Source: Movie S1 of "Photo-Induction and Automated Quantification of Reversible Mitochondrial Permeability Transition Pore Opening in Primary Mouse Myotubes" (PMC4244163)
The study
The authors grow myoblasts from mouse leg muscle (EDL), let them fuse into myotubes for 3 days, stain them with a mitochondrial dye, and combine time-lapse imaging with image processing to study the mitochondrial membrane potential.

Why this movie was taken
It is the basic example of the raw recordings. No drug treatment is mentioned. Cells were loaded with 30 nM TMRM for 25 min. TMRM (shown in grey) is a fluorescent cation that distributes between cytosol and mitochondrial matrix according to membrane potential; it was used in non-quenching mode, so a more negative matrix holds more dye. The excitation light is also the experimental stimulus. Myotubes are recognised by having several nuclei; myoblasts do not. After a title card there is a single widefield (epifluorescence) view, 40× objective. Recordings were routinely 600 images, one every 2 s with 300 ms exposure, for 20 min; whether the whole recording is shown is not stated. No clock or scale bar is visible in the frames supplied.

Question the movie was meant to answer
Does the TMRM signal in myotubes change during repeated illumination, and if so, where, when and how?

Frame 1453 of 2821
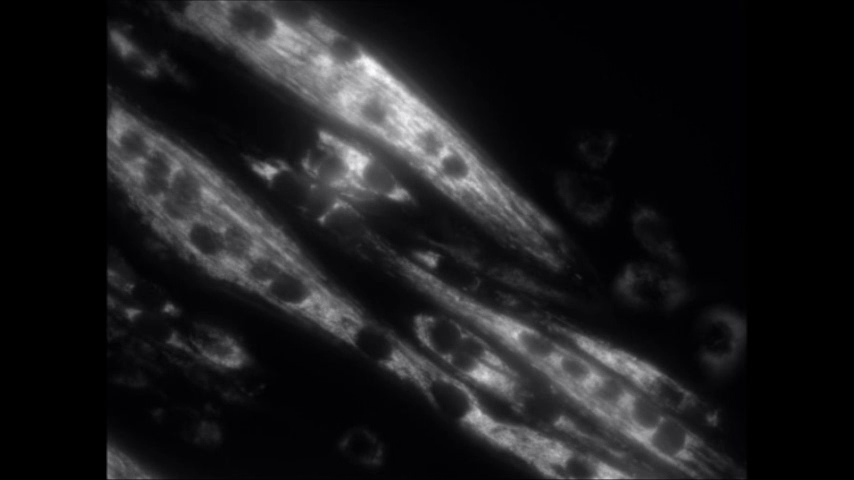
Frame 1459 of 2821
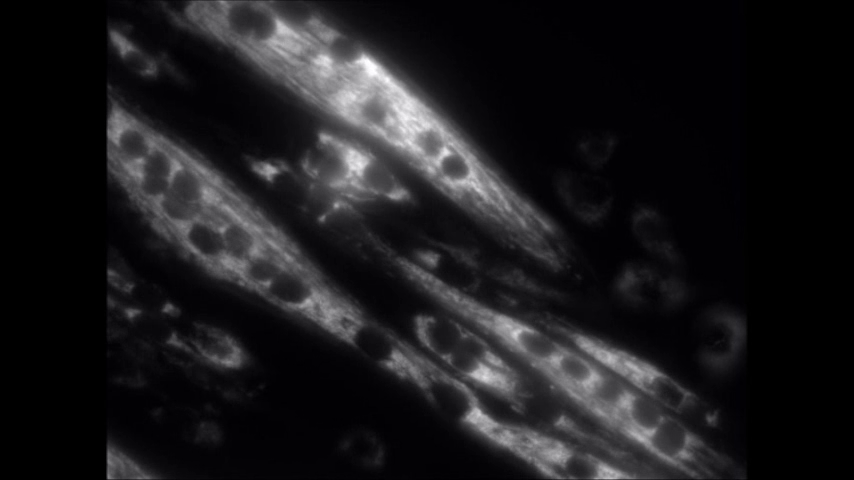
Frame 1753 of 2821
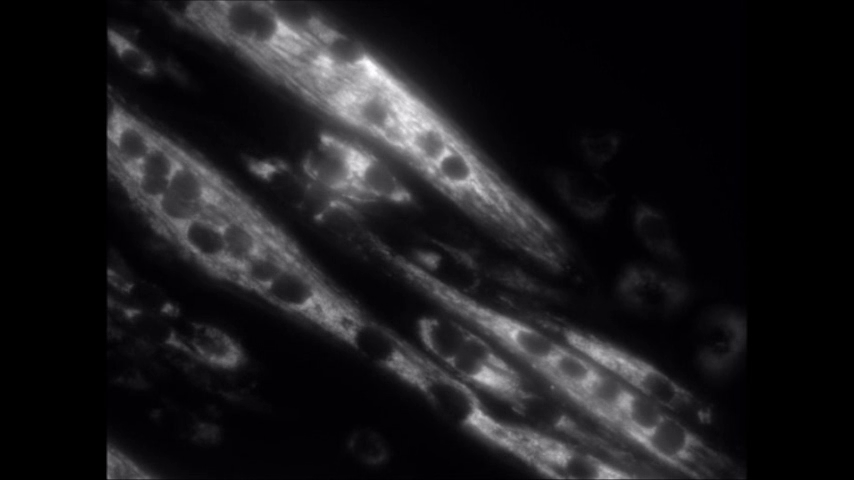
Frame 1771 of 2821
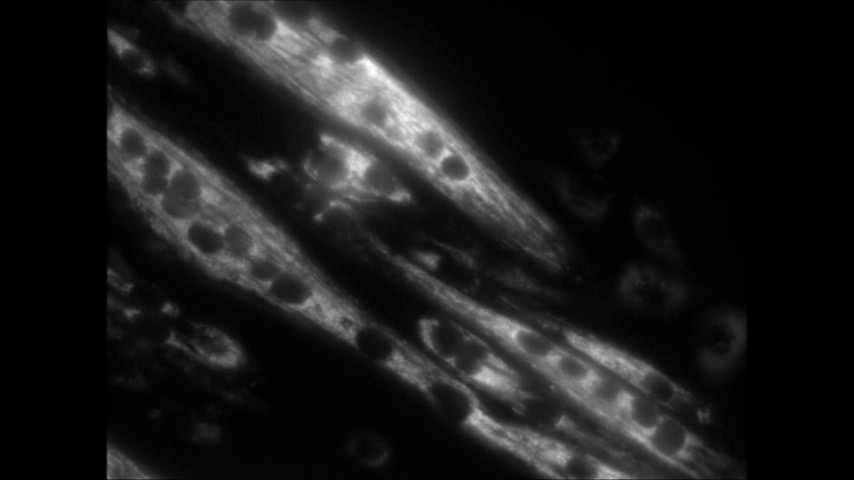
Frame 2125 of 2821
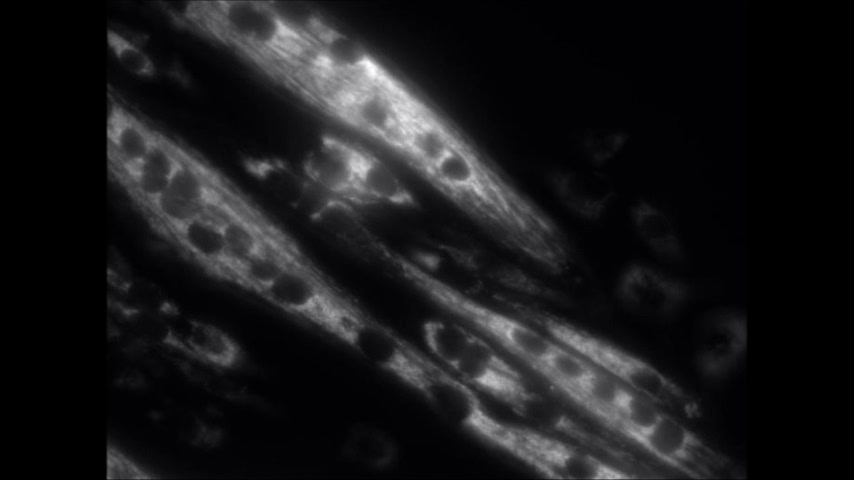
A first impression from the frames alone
One stretch of a single myotube is a recurrent hotspot where neighbouring mitochondrial groups take turns to discharge. Seen: groups between or just beyond the two large nuclei lose TMRM abruptly near 1421, 1991, 2371, 2531, 2591 and 2676, and each regains most or all of it. Other myotubes under the same light show fewer losses. Established: light-excited TMRM can generate ROS, and ROS with matrix calcium favours pore opening. Inference: the stretch may have a lasting local susceptibility. The nuclei nearly fill the cell width here, so they could confine calcium, ROS or metabolites; a coupled mitochondrial cluster is another possibility. Uniform illumination alone does not predict repeated use of one address, although thin cytoplasm also makes events easier to detect.

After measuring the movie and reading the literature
Muscle mitochondria discharge repeatedly in the same spots
In one cultured muscle cell, mitochondria near two large nuclei repeatedly lose and regain their electrical charge under the imaging light, a hotspot that the original authors had already mapped in the same cell.

The cause of this hotspot cannot be tested here: there is one cell, no calcium or ROS signal and no drug. What can be tested is whether the events exist, whether they cluster, and whether neighbours alternate.

The events exist. All six named losses are compact drops of 18-28% between or just beyond the two large nuclei. All six pass half recovery, but only three reach 80% in the window. Drift is smooth, and the surround brightens 2-5% as the spot dims, which argues against bleaching or a focus slip.

They cluster. Movie S2 is the same cell with the authors' detections drawn on it. After merging split marks, 77 of 516 lie between the nuclei, where area predicts 35.5, and 123 lie beyond, where it predicts 75.7. My own detector on Movie S1 agrees: the stretch has roughly 4-10 times more drops per area than the wide part, although injected drops were found as well or better there. Thin cytoplasm is therefore not the whole reason, though mitochondria above and below focus were not modelled. At low thresholds, rises are nearly as frequent as drops, so those counts are partly noise. The right myotube is fairly active too.

They do not alternate by rule. Neighbouring pieces tend to fall in the same frame (overlapping ROIs), and an apparent reuse of the same spot vanished once split events were merged (22 pairs against 19.7). Single episodes such as 2591 look sequential.

The nuclear-plug idea has little support. Activity is already raised in the taper before the first nucleus and stays high beyond the second, and the two sides of the second nucleus are, if anything, weakly coincident. A lasting local susceptibility or a coupled cluster remains compatible. Nor does width give a general rule: the narrow tip of the top myotube is quieter than the right one.

The source paper already holds the finding. It reports repeated events in the same domains, proposes electrical coupling and names hotspots; Figure 6 maps them in this myotube at these two places. Its CsA experiments in other cells support reversible pore opening. That these particular events are pore openings is inference. Depolarising clusters are also known from adult fibres (PMC2946926).

What is left is a descriptive link between hotspot position and geometry in one cell, with other myotubes not clearly agreeing. The finding is real, already published, and its added mechanism is untested, so it scores low.

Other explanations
1. Nuclei as plugs confining calcium, ROS or metabolites; about 10%, untested. For: the density peak lies between the nuclei. Against: density is already raised in the taper before the first nucleus (93-105 per 1000 px against 28-62 in the wide part) and stays 113-132 beyond the second. Coincidence across the second nucleus is weakly above chance (28 against 20.8, p=0.049), which does not suggest a barrier.
2. Detectability in thin cytoplasm as the main cause; about 15%. For: the enrichment follows the narrow half; mitochondria out of focus in the thick part were not modelled. Against: absolute-count density still differs 4-10 fold with injection recovery equal or better in the wide part (38 of 40 against 35 of 40).
3. Motion, drift or focus; below 5% for the six events. Against: smooth drift, slow asymmetric recovery, simultaneous surround gain. Small low-threshold events are less secure.
4. Bleaching or illumination pattern; below 2%. Against: abrupt local losses with the surround rising.
5. Local mitochondrial density, age or dye load: not testable; compatible with the best explanation.

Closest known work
PMC4244163 (source; opened): nearest. Same cell, same spots, recurrence, hotspots and coupling reported. Left over: the relation of density to width or nuclei, and event order.
PMC2946926 (opened in part): adult mouse muscle fibres; superoxide flashes with matching TMRM depolarisation in discrete clusters. Same: cluster-wise transient depolarisation. Differs: adult fibres, not light-driven, not pore-dependent.
PMC9527904 (opened in part): perinuclear mitochondria of failing cardiomyocytes depolarise more readily. Differs: failing heart, no recurrent flicker.
PMC9146742 (abstract only): stochastic model of photon-stress pore opening with TMRM in cardiomyocytes.
PMC4178183 (abstract only): mitochondrial connectivity in adult mouse muscle fibres.

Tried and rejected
Fractional (log) event map: exaggerates dim thin cytoplasm, and registration to the long myotube leaves relative motion in the right tube; replaced by absolute counts and local re-registration. Checks returned nothing and were rerun in lighter form. Same-frame distances in a check are biased by component splitting and unused. The apparent same-spot reuse in a check did not survive merging of split events and is withdrawn. Bins containing a nucleus have inflated density because little bright area remains, and were not used. The random-placement test treats marks as independent, so its margin is optimistic even after merging. The thin upstream excess (95 against a random maximum of 97) is weaker than that of the two named stretches.

